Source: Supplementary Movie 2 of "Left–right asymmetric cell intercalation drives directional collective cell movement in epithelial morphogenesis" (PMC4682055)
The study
The authors study the Drosophila male genitalia, which make a full turn during pupal life. They ask how the surrounding epithelium, a ring-shaped single layer called the A8 tergite lying between the A7 epidermis and the genitalia (A9), behaves during this process. They use live imaging, gene knockdown and numerical simulation.

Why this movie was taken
It is part of the basic description of cell behaviour in the anterior part of A8 (A8a) in otherwise unmanipulated flies. DE-Cad::GFP knock-in flies carry GFP on E-cadherin, an adhesion protein of the adherens junctions, so cell outlines appear bright (grey-white). Single panel, confocal imaging with a 20x objective, anterior up. One image every 15 s; 186 frames, so about 46 min if every image was kept. The exact pupal age is not stated and no clock or scale bar is visible. Coloured dots (yellow, green, red, cyan, magenta) appear to label individual cells; the caption does not explain them.

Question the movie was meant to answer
What do individual A8a cells, their shared boundaries and their positions relative to neighbours do over time?

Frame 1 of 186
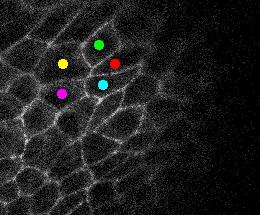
The A8a epithelium is a single sheet of cells that must stay sealed while the genitalia it encircles make a full turn. E-cadherin holds neighbours together at adherens junctions, where cortical actomyosin normally pulls. In other epithelia, local myosin contraction shortens chosen junctions and new ones grow between different neighbours, so cells can slide past one another without tearing the sheet. If that remodelling has a consistent directional bias, it could move the ring; the movie probes this by following individual cells and their shared boundaries.

For now the sheet is intact: DE-Cad::GFP traces continuous outlines wherever the apical surface is in focus, and its fading to one side probably reflects the tissue curving out of the focal plane rather than junction loss. Cells are irregular, and many are stretched along the same oblique axis, which suggests anisotropic stress or earlier rearrangement, though one frame cannot separate these. The five marked cells form a compact cluster. The two narrow ones lie side by side, their tapered ends meeting close to the large marked cell, with only short contacts between some members. Such short junctions are plausible sites for neighbour exchange, but whether they are shrinking, growing or stable is still unknown.

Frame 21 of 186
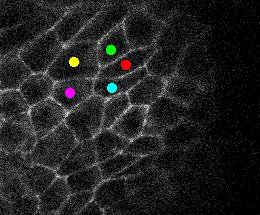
Over about 5 min the A8a sheet moves sideways, roughly perpendicular to the anterior-posterior axis, as a coherent patch. All five marked cells and their unmarked neighbours shift in the same direction by less than one cell width. This could be A8a moving around the genitalia, but whole-sample drift would look similar; only changes between neighbours can tell them apart.

Those contacts have so far survived. The large marked cell still touches the nearer of the two narrow cells, so this short junction has not collapsed; it may have lengthened slightly, though by little more than the measurement uncertainty. Meanwhile the most anterior marked cell narrows, and two unmarked cells posterior to the cluster become less stretched along the oblique axis. Junctional or apical actomyosin contraction could cause this, as could a change in focal depth.

More outlines now appear on the formerly dark side, supporting the idea that those cells were out of focus rather than lacking junctions.

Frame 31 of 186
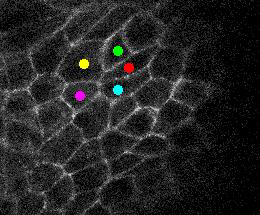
The A8a sheet keeps advancing in the same direction over these 2.5 min, but no longer quite as a rigid patch. The large marked cell and the small one just posterior to it shift further than the most anterior marked cell and the two narrow cells ahead of them, so the cluster shortens along the direction of travel. Pure sample drift would move every cell equally, so some local deformation is probably added to the shared motion, although tissue curvature or a focal shift could contribute.

The most anterior marked cell shrinks further, consistent with apical or junctional contraction, or with compression by its neighbours; without a myosin marker these cannot be separated.

No clear neighbour exchange has occurred. The contact between the large cell and the nearer narrow cell is still short and shows no sustained growth, so the slight lengthening suggested earlier was probably fluctuation. DE-Cad::GFP is faint at its posterior end, leaving its exact length uncertain.

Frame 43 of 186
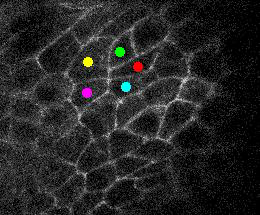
The A8a sheet keeps creeping in the same direction over these 3 min, with its cells still joined. Marked and unmarked cells move by well under a cell width, and several junctions on the trailing side advance further than those ahead. That again suggests slight compression along the direction of travel, though curvature or a focal change could contribute: trailing outlines blur while leading ones sharpen.

The large cell keeps its short contact with the nearer narrow cell, with no measurable change in length. DE-Cad::GFP now resolves this contact more clearly as part of a nearly straight line of junctions, running roughly anterior-posterior between the two trailing marked cells and the three ahead. Tension along these junctions could straighten them, but clearer focus may explain part of the change. At this line, the large cell, the small posterior cell and both narrow cells almost meet at one point, a plausible site for neighbour exchange that is not yet resolved.

The most anterior marked cell does not clearly shrink further, so its earlier narrowing was not sustained constriction.

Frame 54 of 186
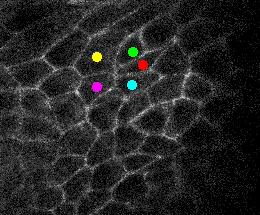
The A8a sheet continues its coherent advance over these 2.75 min, now with a slight anterior component. All five marked cells are carried along by less than a cell width, and the cluster is mildly compressed along the direction of travel, although curvature or focus could contribute.

The short contact between the large cell and the nearer narrow cell is now shrinking: its two ends, stable until now, draw together and it loses roughly a third of its length. At the same time the two trailing marked cells move further anteriorly than the three ahead, so the rows slide past each other along the straight line of junctions. Junctional actomyosin could be shortening the contact, or the slip could be closing it passively; DE-Cad::GFP cannot tell these apart. No new contact is yet clear at the crowded meeting point.

The large cell's anterior border also fades. With more trailing outlines coming into focus at the same time, this more likely reflects a shifting focal plane than lost adhesion or cell fusion.

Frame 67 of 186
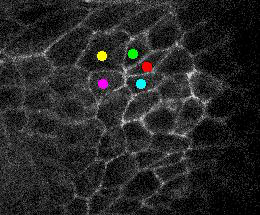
Beneath the collective advance, A8a shears slightly over these 3.25 min. Posterior cells travel further than the elongated anterior cells, whose junctions move less. This suggests an anterior restraint, perhaps attachment to A7, though tissue curvature or tilt could distort the gradient.

The contact between the large cell and the nearer narrow cell shrinks steadily until its ends merge, within resolution, in a compact DE-Cad::GFP spot. The border between the two trailing cells now reaches the junction line slightly anterior to the border between the narrow cells, whereas at the start it arrived level with or just posterior to it. The small trailing cell has therefore probably begun to touch the nearer narrow cell, by a very short edge. The closing contact originally leaned into the direction of travel at its anterior end. In this rotating epithelium most remodelled boundaries are oblique in one sense and accumulate myosin II (PMC5516087), which makes active shortening plausible here, but myosin is not labelled and passive slip between the rows would also fit.

Posterior to the cluster, an unmarked cell loses its pointed end and rounds up, suggesting a changed local tension balance.

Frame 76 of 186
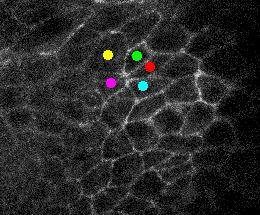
The short contact between the large cell and the nearer narrow cell has probably closed, so one neighbour pair has separated. The tip of the most anterior marked cell now reaches the crowded DE-Cad::GFP spot where the border between the two trailing cells ends. From there a short bridge runs posteriorly to the point where the two narrow cells meet, and along it the nearer narrow cell probably touches the small trailing cell. Actomyosin contraction could have closed the old junction, but myosin is not labelled, and a higher-order vertex remains possible.

A second boundary is shortening as well. The border between the small trailing cell and the more posterior narrow cell, about half a cell width long at the start, is now about half that, as an unmarked posterior cell wedges in below it. The two trailing cells are thus losing ground against both narrow cells as they slip anteriorly.

Junctions ahead of the cluster advance while the crowded point barely moves in that direction, so the cells between them spread out. The most anterior marked cell becomes more compact as its anterior end draws posteriorly. The large cell's trailing outline blurs with its neighbours', more likely from defocus than junction loss.

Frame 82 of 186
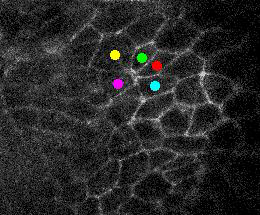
The probable neighbour exchange is holding. The nearer narrow cell still appears to meet the small trailing cell across a short DE-Cad::GFP bridge. It persists through these 1.5 min, making a momentary vertex fluctuation less likely, yet it shows no measurable lengthening, and the large cell has not regained its old contact. The bright spot at the bridge's anterior end, by the tip of the most anterior marked cell, is changing: it becomes drawn out along the direction of travel instead of along the junction line. It may be a nascent edge between that cell and the small trailing cell, still too short to separate from a crowded vertex. If so, extension starts slowly after closure, perhaps limited by local tension or adhesion assembly; neither is measured here.

Meanwhile A8a advances steadily by about a quarter of a cell width. Most cells move nearly together, so the spreading seen earlier does not clearly continue, and sample movement could contribute to the shared step.

The large cell's trailing and anterior borders reappear, confirming that their earlier fading was defocus rather than lost adhesion.

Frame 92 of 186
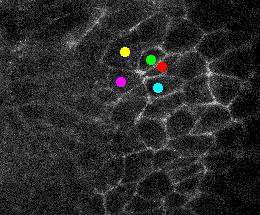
The exchange is moving slowly toward a new partner pair over these 2.5 min. DE-Cad::GFP now clearly outlines the border between the large and small trailing cells, which ends in a bright streak at the most anterior marked cell's tip. This streak, roughly a quarter of a cell width long and lying along the direction of travel, is probably a young edge between that cell and the small trailing cell. It separates the large cell's corner from the nearer narrow cell. Just posterior, the bridge where the nearer narrow cell meets the small trailing cell persists without measurable growth. Cadherin concentrated on the young edge could reflect crowding as old junctions collapse or new adhesion assembly; the movie cannot separate these.

A8a still advances by roughly a quarter of a cell width, mostly as a unit. The most anterior marked cell rounds slightly and is at about its smallest, while the nearer narrow cell stays thin.

Posterior to the cluster, one unmarked cell becomes larger and rounder, and farther ahead another becomes more oblique as its trailing junction tilts. Local stresses may therefore be reshaping cells without visible exchange, though shifting focus could exaggerate this: several trailing outlines fade over the same interval.

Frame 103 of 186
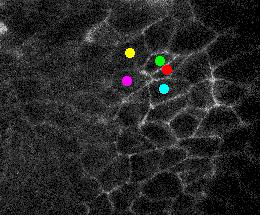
The new edge between the most anterior marked cell and the small trailing cell begins to extend, a modest but steady gain over these 2.75 min. The DE-Cad::GFP streak between the vertex shared with the large cell and the nearer narrow cell's tip lengthens and starts to tilt toward the anterior-posterior axis. The bridge between the nearer narrow cell and the small trailing cell stays short, so the growth belongs mainly to the new pair. Slow growth after closure fits contraction and extension being partly separate steps. The region is crowded, so the exact length is uncertain.

A8a also keeps advancing, but the gradient has reversed: the anterior cells now travel slightly further than the marked cluster and most posterior cells. This weakens my earlier suggestion of a lasting anterior restraint; the shear may fluctuate, or curvature and focus may distort it.

Posterior to the cluster, a rounded cell flattens obliquely over about a minute midway through the interval, as its leading border tilts, while a cell farther ahead broadens. Neighbours probably redistribute stress, though uneven focus means these apparent area changes need not be contraction or growth.

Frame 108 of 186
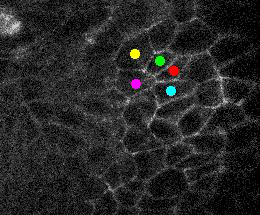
The edge between the most anterior marked cell and the small trailing cell keeps extending, so the rearrangement now looks like a real T1 transition, in which four cells swap partners: the large cell and the nearer narrow cell have parted, and these two have met. The DE-Cad::GFP spot at the vertex with the large cell becomes compact again, while the nearer narrow cell's tip lies further along the direction of travel. The edge between them is dimmer than the spot. Pull on its ends or new junction assembly could lengthen it; neither is measured.

Over these 1.25 min, A8a advances unevenly. Cells posterior to the cluster move further than the anterior cells, which scarcely shift, and a long junction ahead of the cluster tilts as its posterior end outruns its anterior end. The shear has therefore switched back, supporting fluctuation rather than a fixed restraint.

The border between the small trailing and more posterior narrow cells remains short, and the lower border of the small trailing cell now nearly lines up with the border between the two narrow cells. The large cell's sharper outline mainly reflects better focus, and confirms that its border with the small trailing cell persists.

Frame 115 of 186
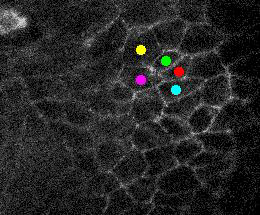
The T1 transition advances more clearly: the edge between the most anterior marked cell and the small trailing cell lengthens further over these 1.75 min, to nearly half a cell width. Its anterior end stays at the compact DE-Cad::GFP spot shared with the large cell. Its other end, at the nearer narrow cell's tip, is carried forward, so the small trailing cell pushes a broad corner between the large cell and the narrow cells. The bridge to the nearer narrow cell remains short and dim. Noisy borders leave exact lengths uncertain.

The two trailing marked cells drift anteriorly while the three ahead scarcely do, and this slip probably helps stretch the new edge. Active contraction or junction assembly could contribute.

A8a keeps moving, with posterior cells advancing about half as far again as the cluster. Posterior and ahead of it, one unmarked cell becomes more compact and round, consistent with local contraction or compression, though its clearer outline partly reflects focus.

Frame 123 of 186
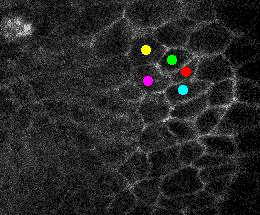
The outcome of the T1 transition becomes plain over these 2 min. The marked cell directly ahead of the large one (my "most anterior") broadens, and DE-Cad::GFP outlines its oblique edge against the small trailing cell, about half a cell width long. The edge is clearer rather than longer: its length hardly changes, but it leans further toward the anterior-posterior axis. The small trailing cell and the broadening cell are therefore new partners, replacing the contact lost between the large and nearer narrow cells.

The nearer narrow cell shortens, its tip now well away from the compact DE-Cad::GFP spot, and keeps only a short contact with the small trailing cell. The broadening cell reverses its long narrowing; relaxation of its cortex, or pull from its neighbours, could explain this, and sharper focus may exaggerate it.

A8a advances about a quarter of a cell width. The rounded unmarked cell posterior and ahead becomes oblique again, so its compaction was transient.

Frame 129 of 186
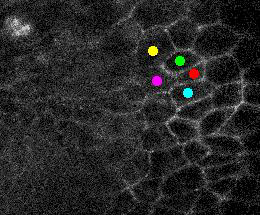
The rearranged contact is holding over these 1.5 min rather than growing further. DE-Cad::GFP still marks an oblique edge between the small trailing cell and the cell directly ahead of the large one, which keeps its rounded-oval outline. The edge does not measurably lengthen, so extension may be pausing. The nearer narrow cell stays short and appears to keep its contact with the small trailing cell; this contact, faint until now, becomes slightly longer and easier to follow. The small trailing cell also still meets the more posterior narrow cell along a short border.

A8a advances by roughly a quarter of a cell width around the cluster while the most posterior cells hardly move. The shear has therefore reversed once more, and the more posterior narrow cell lags slightly behind its marked neighbours.

Posterior to the cluster, a compact unmarked cell opens its bright trailing corner into a short edge against a neighbour, perhaps local junction growth, although sharper focus could contribute. Trailing outlines dim, probably from defocus.

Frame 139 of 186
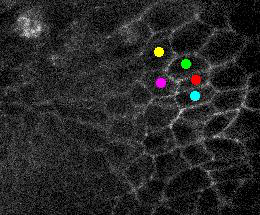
A8a strengthens the rearranged contacts over these 2.5 min. The nearer narrow cell loses its tapered trailing tip and becomes boxier, and DE-Cad::GFP now sharply outlines a roughly anterior-posterior border with the small trailing cell, about a third of a cell width long. The cell directly ahead of the large one also enlarges and keeps its oblique edge with the small cell, while the large cell remains separated from the nearer narrow cell. The small trailing cell thus gains contact with both cells as its row slips anteriorly. Relaxing tension or pull from neighbours could open the blunt end; neither is measured, and sharper focus may exaggerate the change.

The marked cells move forward and posteriorly by similar small amounts, the posterior shift coming mainly in the second half. Just anterior to them, a junction between two unmarked cells travels about twice as far forward, so its trailing cell widens and its leading cell narrows. Local deformation is therefore still superimposed on the shared movement.

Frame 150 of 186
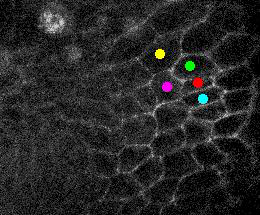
The rearranged contacts now look stable over these 2.75 min. DE-Cad::GFP still marks the oblique edge between the small trailing cell and the cell directly ahead of the large one, and the short border between the small cell and the nearer narrow cell also survives. The large cell does not regain its old narrow partner. Neither contact clearly lengthens, so junction extension has probably slowed, but persistence through continued tissue movement strengthens the case for a completed T1 transition.

A8a drifts slightly posteriorly at first, then makes most of its forward advance late. The small trailing cell, the more posterior narrow cell and their posterior neighbours outpace the large cell's trailing border. The large cell consequently widens, while the posterior narrow cell's blunt trailing end tapers. Local shear could drive both changes without another exchange, though sharper focus may exaggerate them.

Just posterior to the cluster, a junction initially rich in DE-Cad::GFP dims with little measurable shortening. Cadherin redistribution or defocus could explain this; the junction itself persists.

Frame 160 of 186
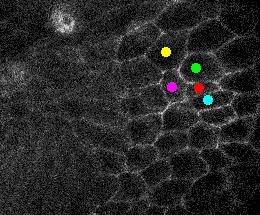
The T1 transition is holding, and the cells around it are now readjusting. Over these 2.5 min the small trailing cell narrows along the direction of travel because its trailing edge advances further than its leading edge. Its border with the large cell also appears shorter. Contraction of this cell or squeezing by its neighbours could explain both, and a focal shift may exaggerate them. Meanwhile the cell directly ahead of the large one grows rounder and fuller, and DE-Cad::GFP sharply marks its oblique edge with the small cell. That edge keeps its length and turns closer to the anterior-posterior axis, and the large cell stays apart from the nearer narrow cell, so the swap has not reversed.

A second contact is closing. The border between the small trailing cell and the more posterior narrow cell, already short, dwindles almost to a point, and the narrow cell keeps a tapered trailing end with an oblique edge against the unmarked cell posterior to it. These two narrow and trailing cells now barely touch, so four cells nearly meet at one vertex. Slip of the trailing row anteriorly, which continues here, could be parting them; junctional contraction would look the same.

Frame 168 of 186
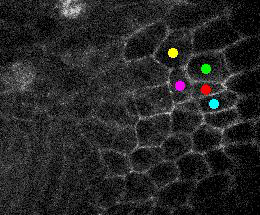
The first swap persists over these 2 min, while the second contact reaches the point of closure. DE-Cad::GFP resolves the border between the two narrow cells as a nearly straight line continuous with the small trailing cell's posterior edge. The more posterior narrow cell tapers to this line beneath its partner, so it meets the small trailing cell at a point at most, and the unmarked cell just posterior already reaches close to the nearer narrow cell. This is the crowded, four-cell arrangement expected midway through a neighbour exchange. Aligned borders could reflect shared tension, but trailing outlines sharpen at the same time, so better focus may explain part of the alignment.

The large cell stays apart from the nearer narrow cell, and the small cell keeps its oblique edge with the cell directly ahead of the large one.

A8a advances about a quarter of a cell width. Cells in and anterior to the cluster move slightly further than those posterior to it, so the shear between rows has shifted again.

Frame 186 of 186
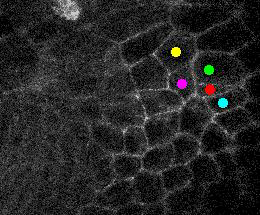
A8a is probably completing a second neighbour exchange beside the first over these 4.5 min. The more posterior narrow cell's trailing corner withdraws from the shared vertex, clearly by about midway, and its trailing end becomes an oblique edge. The unmarked cell just posterior reaches up into the space and meets the nearer narrow cell along a new short edge, about a quarter of a cell width by the end. The small trailing and posterior narrow cells therefore separate. Focus also shifts, so lengths are approximate.

The first exchange holds: DE-Cad::GFP marks a nearly straight anterior-posterior line where the small cell meets the cell ahead of the large one and the nearer narrow cell. The edge that began across the direction of slip has thus rotated onto the anterior-posterior axis. The marked cells slow to about a third of their earlier pace while posterior cells advance further; this difference could help drive the new swap, though junctional contraction is untested.

Over the movie, A8a cells thus advance while gradually trading neighbours within an intact sheet, the trailing pair slipping steadily anteriorly past the three ahead. Slow intercalation could drive or accommodate ring movement, but one cluster cannot establish a consistent directional bias.

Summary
The A8a sheet moves while changing its internal arrangement, which adherens junctions allow because cells can swap partners without the sheet opening. DE-Cad::GFP outlines stay continuous wherever focus permits. Over about 46 min the marked cells travel roughly three to four cell widths together, perpendicular to the anterior-posterior axis, and slow late, most of all in the last 4.5 min. Whole-sample drift may contribute to this movement, but not to neighbour changes.

Throughout, the two trailing marked cells slip anteriorly past the three ahead, and the contacts between the rows are rebuilt one after another. The contact between the large cell and the nearer narrow cell is stable for about 10 min, then closes by about 17–19 min, while the small trailing cell gains a short contact with the nearer narrow cell. A young edge between the small trailing cell and the cell ahead of the large one appears by about 23 min, reaches about half a cell width by 29 min and is kept to the end, rotating toward the anterior-posterior axis. The border between the small trailing cell and the more posterior narrow cell halves in the first 19 min, lingers, and is lost at about 40–44 min, replaced by contact between the nearer narrow cell and an unmarked posterior cell. Junctional actomyosin probably contributes, but neither myosin nor tension was shown here.

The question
The movie answers much of it. A8a cells travel together, change shape, and slide past one another by losing some shared boundaries and gaining others. Frame 1 shows the large cell touching the nearer narrow cell; frames 43–67 show that contact shrinking to a point. Frames 82–117 show the replacement border between the small trailing cell and the cell ahead of the large one emerging and growing, and frame 186 shows it persisting. Frames 160–186 show a second exchange, less securely because focus shifts. The first lost contact leaned into the direction of travel at its anterior end. Known work on this tissue reports that most remodelled boundaries are right-oblique to the anterior-posterior axis and accumulate myosin II, and that intercalation there drives the movement (PMC5516087). This cluster agrees in tilt, but one cluster cannot show the bias across A8a, or whether exchanges drive or merely accommodate movement.

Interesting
First, the rows slide in one sense. The trailing marked cells shift anteriorly relative to those ahead by about one cell width, steadily from start to end rather than only during the swaps. It could reflect chiral junction remodelling or shear imposed by neighbouring tissue. I am confident of the slip, not its cause. Tracking many cells in normal and reversed-handedness flies, with myosin imaging and junction ablation, would test this.

Second, in the first swap the new edge stays very short and rich in DE-Cad::GFP for several minutes after closure before it extends. Separate control of closure and extension is possible; confidence is moderate, because the crowded vertex is poorly resolved. Higher-resolution cadherin and myosin imaging, with acute myosin inhibition at each stage, would help.

Third, the nearer narrow cell loses about 60% of its visible apical area by the end, while the cell anterior to it first shrinks to about half its area by 23 min and then more than triples. This could be compression and release as neighbours change, constriction, or early extrusion of the narrow cell. Confidence is moderate for the outlines, low for their meaning. Longer three-dimensional imaging with membrane and caspase reporters would distinguish these.

